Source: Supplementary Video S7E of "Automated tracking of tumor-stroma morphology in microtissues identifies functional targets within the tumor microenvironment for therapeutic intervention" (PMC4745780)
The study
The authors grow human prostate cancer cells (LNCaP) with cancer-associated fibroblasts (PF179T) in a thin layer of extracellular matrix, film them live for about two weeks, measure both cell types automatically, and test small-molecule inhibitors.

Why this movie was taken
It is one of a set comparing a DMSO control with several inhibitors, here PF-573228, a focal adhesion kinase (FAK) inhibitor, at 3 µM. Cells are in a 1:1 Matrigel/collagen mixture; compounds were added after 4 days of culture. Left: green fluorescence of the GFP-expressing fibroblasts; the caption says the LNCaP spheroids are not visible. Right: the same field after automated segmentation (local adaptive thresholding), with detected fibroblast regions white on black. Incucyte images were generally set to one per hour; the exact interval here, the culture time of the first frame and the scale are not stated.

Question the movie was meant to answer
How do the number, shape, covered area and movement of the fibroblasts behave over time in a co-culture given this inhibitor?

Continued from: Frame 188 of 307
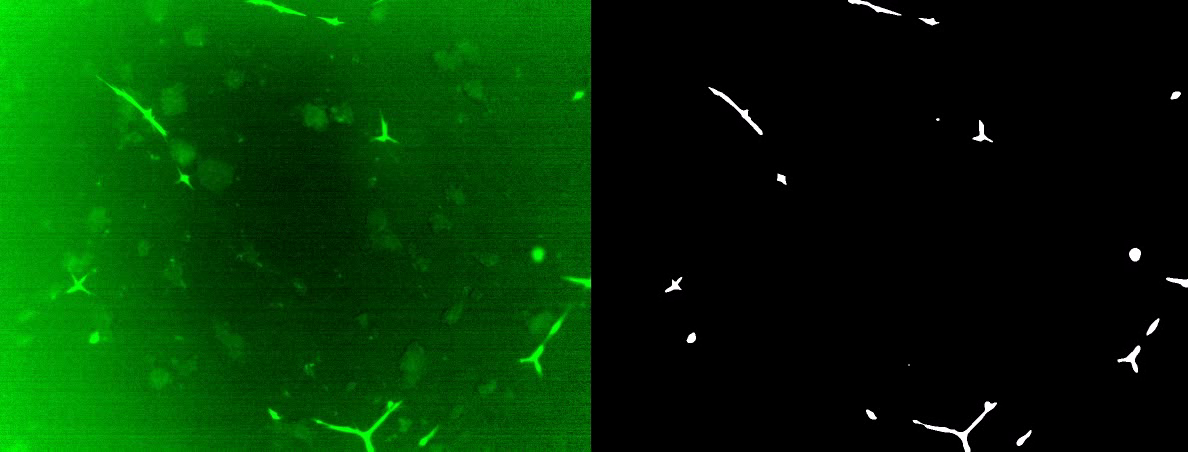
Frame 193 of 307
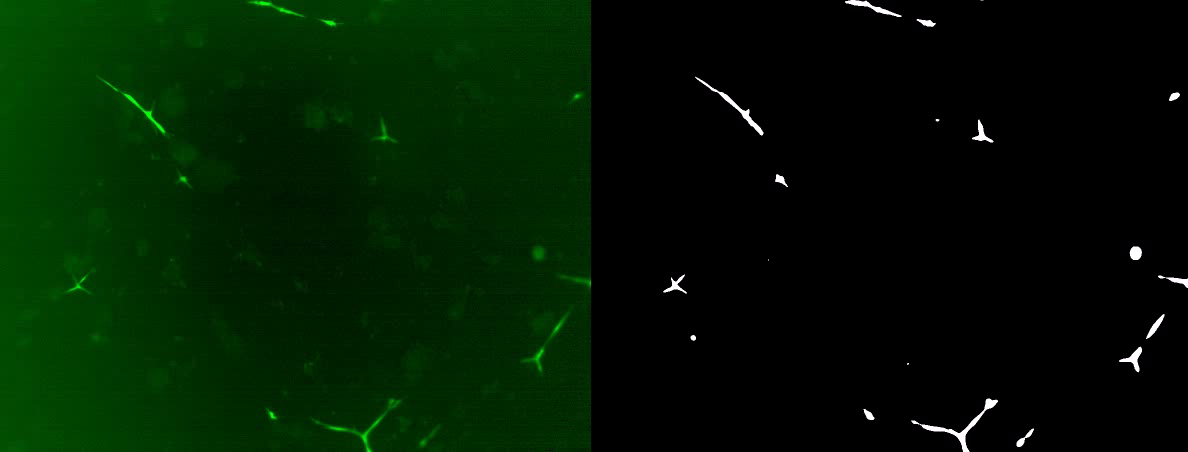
A compact fibroblast below the four-pointed left-hand cell loses most of its GFP within a few frames, so losses have resumed after the quiet recovery. It is still bright in frame 191, narrows and flattens in 192, and is only a faint smudge by 193. Field brightness is fluctuating, but frame 189 is similarly dim and the cell stands out strongly there, while the neighbouring star stays sharp at both times. Abrupt membrane rupture with leakage of cytosolic GFP is therefore likelier than defocus or exposure, though what triggered it cannot be seen. Its lack of long arms fits poor anchorage, but the round right-hand cell persists without arms, so rounding alone does not predict death.

The other fibroblasts largely hold their arms and positions. The upper-left spindle's upper arm is segmented slightly farther out, consistent with slow extension, or only with better contrast. Any FAK inhibitor present has not made these established protrusions collapse; one isolated death cannot be assigned to it.

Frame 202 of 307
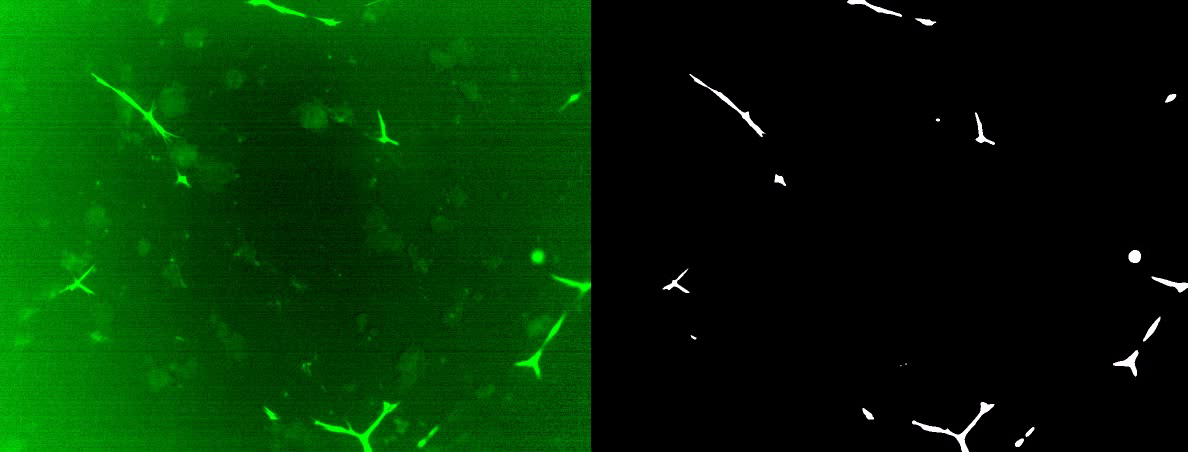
The surviving fibroblasts are remodelling their arms slowly while staying almost in place, and no further cell is clearly lost. The star-shaped left-hand cell loses its shortest point by about frame 197 while its opposite long arms persist, so it becomes less radial and more polarised. The three-armed cell right of centre lengthens and slims its upper arm as a shorter one recedes, and the upper-left spindle's upper tip advances a little, continuing its earlier trend. Such selective growth and withdrawal fits adhesions strengthening on some fibres and releasing on others. If the inhibitor is present, some turnover therefore continues. Several right-hand cells shift slightly inward and downward, which could be crawling or local gel movement.

The cell that faded by frame 193 remains as a dim smudge in the same spot, supporting death over departure.

Frame 202's jump brightens cells, spheroid-like bodies and background together without the retraction seen at 97 and 169, so exposure or display scaling is likelier than another medium change.

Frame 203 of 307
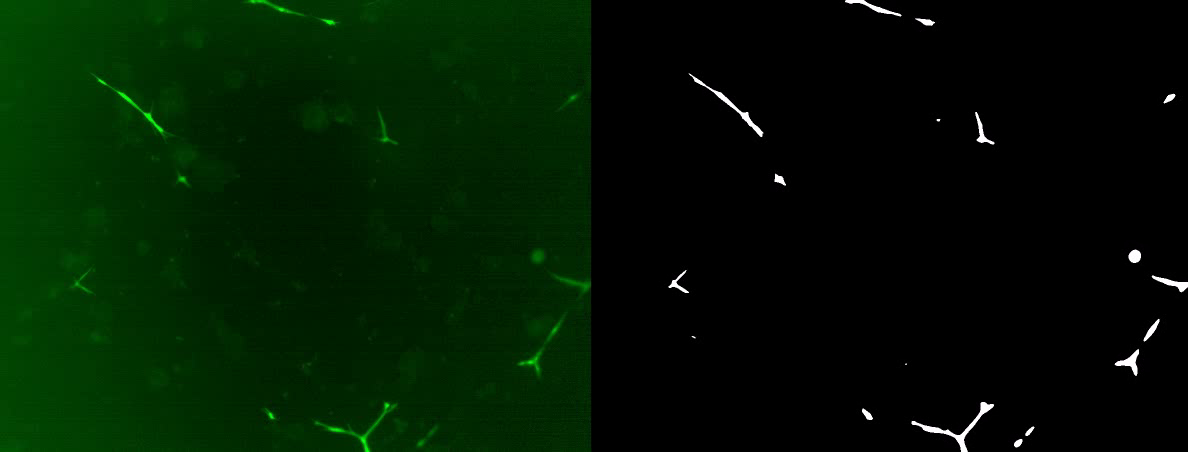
The fibroblast network is essentially unchanged over this single step. GFP, the spheroid-like bodies and the background all dim together, yet the upper-left spindle, the three-armed cell near the bottom and the round right-hand cell keep nearly the same segmented outlines. This reversal supports exposure or display scaling as the cause of the jump at frame 202, rather than a change in GFP content or in the medium.

The left-hand star is a possible exception. Its lower-left arm shrinks to a faint stub and drops out of the segmentation, while the two arms on its other side keep their length and angle. If real, this is a local adhesion letting go and the arm pulling back, which would continue the cell's recent loss of points. However, a thin arm could also be lost in the dimmer image, where background is highest, so retraction is only provisional. It says nothing specific about FAK inhibition.

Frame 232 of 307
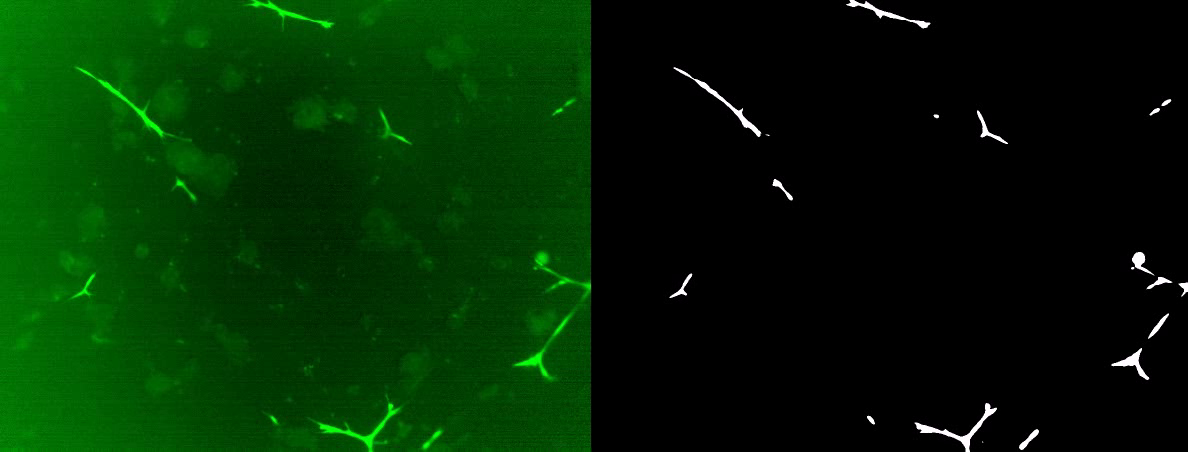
The fibroblasts keep rebuilding their arms and reaching toward neighbours while their bodies barely move, and no cell is clearly lost. The upper-left spindle's upper tip advances, and its lower end puts out a curved process from frame 208, skirting a spheroid-like body. The small cell below it trades points for one dominant arm, while the cell right of centre grows a second long arm. Much of this starts before brightness rises around frame 222, so display gain alone cannot explain it; actin-driven protrusion on integrin adhesions is likely.

At right, the edge cell's thin arm reaches the round cell by about frame 216, and the lower-right cell's upper arm appears to meet the edge cell, suggesting a network, though overlap in depth is possible. The left star's lower-left arm really was withdrawn: it is still missing in the bright frames 205 and 207, then grows back by about 214 as the lower-right arm shortens. Arms are thus exchanged within roughly ten frames.

The two spheroid-like bodies beside the upper-left spindle merge into one lobed mass by about frame 219, as growing neighbouring LNCaP spheroids probably would.

Any FAK inhibitor present still permits outgrowth and arm turnover.

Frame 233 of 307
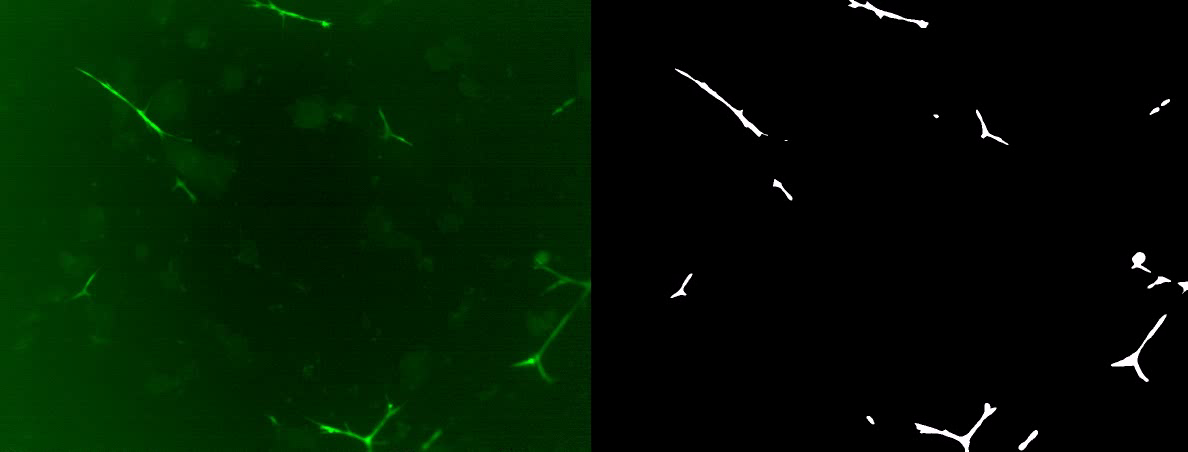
The fibroblasts hold their shapes over this single step, with no clear extension, withdrawal or loss. GFP, the spheroid-like bodies and the background all dim together, as at frame 203, so this is probably exposure or display scaling rather than GFP leaking from dying cells. The upper-left spindle keeps its fine side spike and the curved process at its lower end. These thin structures were among the first to go at frame 169, so their persistence argues against a new disturbance and suggests that their matrix anchorage is intact.

The lower-right cell's upper arm, segmented separately before, now joins its body. A continuous arm was already visible in the fluorescence, so this is a thresholding change, not new growth or a new contact. The arm still appears to reach the edge cell, so the possible link at right persists, though overlap in depth remains possible. Nothing here bears specifically on FAK inhibition.

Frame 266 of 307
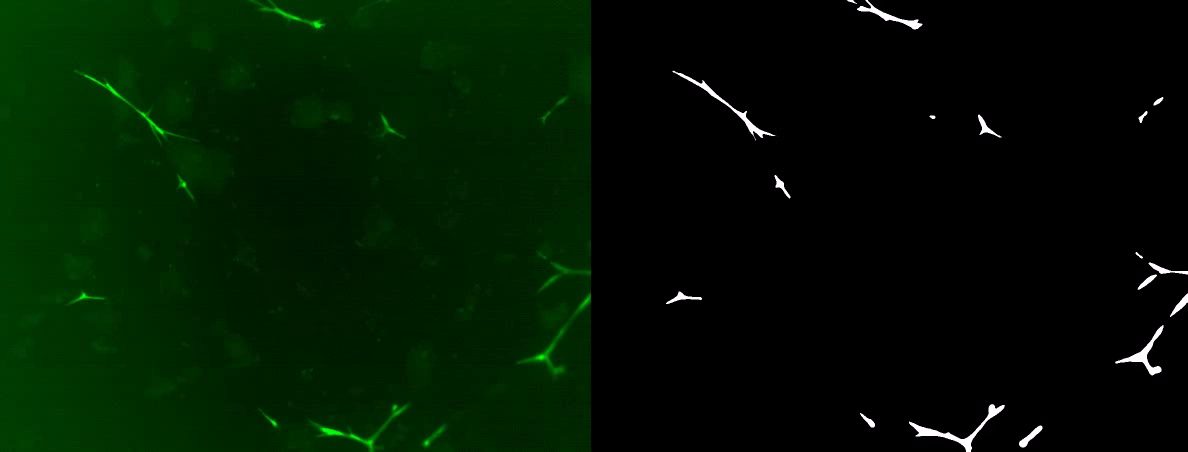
The surviving fibroblasts redirect their arms while staying in place, but one long-resistant cell is lost. The round right-hand cell loses about half its GFP contrast between frames 233 and 251 while its diameter stays nearly constant, then breaks up into faint haze by about 258, crossed by the tip of the edge cell's arm. The adjoining arms stay sharp. Fading in place without shrinking fits slow leakage of GFP from a dying cell, slower than the abrupt loss at frame 193; movement out of the focal plane is less likely but possible.

Around frame 249 the left star swaps its upper arm for a sideways one, and the upper-left spindle's lower end forks from about 240. The cell right of centre shortens its upper arm by 255. Such exchange suggests continued adhesion turnover, even if FAK inhibitor is present.

Along the lower-right cell's upper arm, a thicker segment again moves outward, away from the cell body. It may be moving cytoplasm or a second cell aligned end to end.

No field-wide withdrawal or background jump appears near frame 241, so a further medium change did not follow at the same three-day spacing as between 97 and 169.

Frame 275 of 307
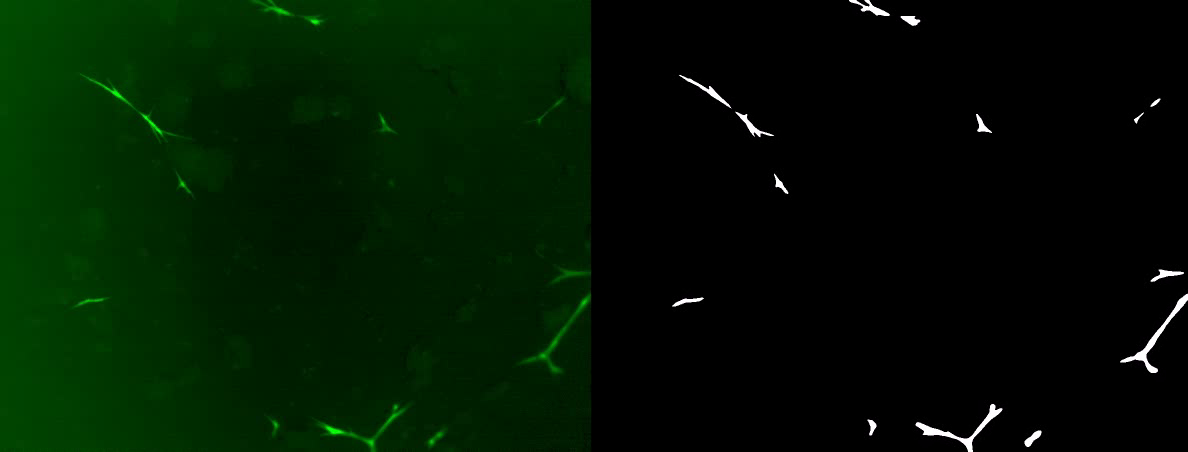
The fibroblasts again withdraw fine processes within a single frame, at 267, as the background jumps and the spheroid-like bodies turn dark. The left star loses its upper point and becomes a slim bar, the right-edge cell loses its upper arm, and the cell right of centre and the small cell below the upper-left spindle shorten their lower arms. These steps at 97, 169 and 267 correspond to about days 4, 7 and 11 at hourly imaging, so an alternating three- and four-day medium or inhibitor schedule fits well. The probable DMSO control jumps at the same three frames and withdraws each time, which makes handling or fresh medium, not FAK inhibition, the likely cause.

The response is milder than at 169, with segmented area down by about a fifth rather than two fifths. The upper-left spindle keeps its forked end, suggesting firm anchorage, though its narrow waist splits in the segmentation and could join two aligned cells. By 275 the small cell's tail has partly regrown, while the left cell remains a bar. No fibroblast is clearly lost.

The dark bodies become hazy and bright by about 271, before the overall brightness drops at 273. They were already bright before 267, so they probably look dark only until fluorescent medium equilibrates with them or its signal declines around them.

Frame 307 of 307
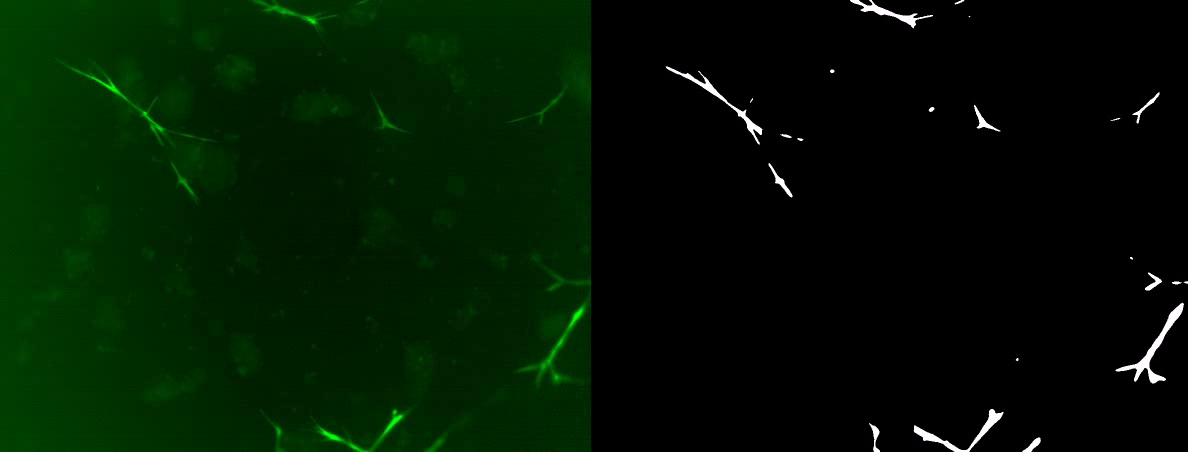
The fibroblasts finish the withdrawal and regrowth cycle by lengthening again, but one fails. The left-hand cell, still a slim bar at frame 280, beads at 283, breaks down to a bright dot by 286 and is undetected by 291 while others stay sharp. Beading followed by fading in place makes death likely after its earlier arm withdrawal, so not every cell recovers.

Survivors gain processes: the upper-left spindle advances its upper tip and sends a long, thin process past a spheroid-like body, while the small cell below grows an arm up along that body's edge toward the spindle's fork. The cell right of centre lengthens its upper arm by 291, and the lower-right cell grows an extra short branch by about 286. These gains persist, fitting actin protrusion held by integrin adhesions. The spindle's segmented waist rejoins, so that split does not support two cells.

The spheroid-like bodies become more distinct, through growth, autofluorescence or better contrast.

About ten fibroblasts remain, elongated but largely stationary and mostly unlinked. In the probable DMSO control, fibroblasts by now form a branching, connected network covering about four times more area. If PF-573228 is present, it spares protrusion in single cells while expansion stays limited; how much was already lost before dosing keeps the size of its effect uncertain.

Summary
Fibroblasts in a Matrigel/collagen gel probably grip matrix through integrins, extend actin-driven arms and turn adhesions over with help from FAK. LNCaP cells share the gel unlabelled. About 70 segmented regions, mostly round cells, were present at frame 1. A few cells polarised by frame 12, but regions fell to about 45 by frame 54 and below 30 by frame 93, through disappearance, merging and focus. Survivors became spindles or branched cells, especially from frames 61 to 138. Central cells then faded in place between frames 138 and 163, probably dying. At frames 97, 169 and 267, cells withdrew fine processes within one frame as the background jumped, then largely rebuilt them. The companion movies brighten at frame 97 too, and the probable DMSO control does so at all three; at hourly imaging these are about days 4, 7 and 11, fitting medium or inhibitor additions. By frame 307 roughly ten long, branched fibroblasts remained, most bodies near their earlier positions while their arms kept changing.

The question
The movie answers this, with the probable DMSO control (identified by file order) for comparison. Fibroblast number falls steeply (frames 1, 93, 168), then more slowly to 307. Round cells become spindles and branched cells (93, 203, 307). Segmented area falls by about a fifth to frame 96, dips further after 97, then rises to about 1.7 times its frame 96 value by 307, as growing arms outweigh lost cells. In the control it rises about fivefold over the same frames, from a similar starting area, and the cells join into a branching network. Here they stay mostly separate. Bodies move little; most motion is arm growth and withdrawal, except a thick segment that slides along the lower-right arm (168 to 174, and 233 to 266). The data therefore fit restricted fibroblast expansion and networking under PF-573228, with protrusion preserved. Two limits remain: one field per condition, and this field had already lost more cells than the control before frame 97, the likely dosing time. The companion movie that is probably the other FAK inhibitor, Y11, also keeps few, spread cells, but it too was sparse before dosing.

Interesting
Fibroblasts withdraw together at frames 97, 169 and 267, then recover. The probable control does the same at the same frames, so I am confident this is a reaction to handling, cooling or fresh medium rather than to FAK inhibition. Raised contractility or loosened adhesion could cause it. Compare mock handling with warmed and cool medium, measuring phospho-FAK (Tyr397) and myosin light-chain phosphorylation.

Single cells still elongate, yet no large network forms. In other work, fibroblasts with kinase-dead FAK are very elongated in dense 3D matrix but transmit force to collagen poorly [PMC5311912]. Poor traction could leave these cells anchored but unable to pull neighbours together; this is a guess. Image collagen fibres by reflection and track their displacement around arms.

Compact fibroblasts seem to be lost more often than spread ones, suggesting that anchorage supports survival. Confidence is moderate to low: a round cell lasted until about frame 250, while the slender central cells and the left-hand star failed; the other star withdrew at 169 but recovered. Track each cell's shape before death with a caspase reporter and a membrane-integrity dye, with and without integrin-blocking antibodies.

Hazy, lobed bodies grow several-fold from frame 54 to 232, and two fuse by about 219. They turn dark at 169 and 267, then bright again, and fibroblast arms skirt one by frame 307. They are probably LNCaP spheroids that exclude fresh fluorescent medium at first, and may guide or obstruct fibroblasts. Identity is fairly likely, contact uncertain. Use red-labelled LNCaP, fluorescent dextran and confocal stacks.

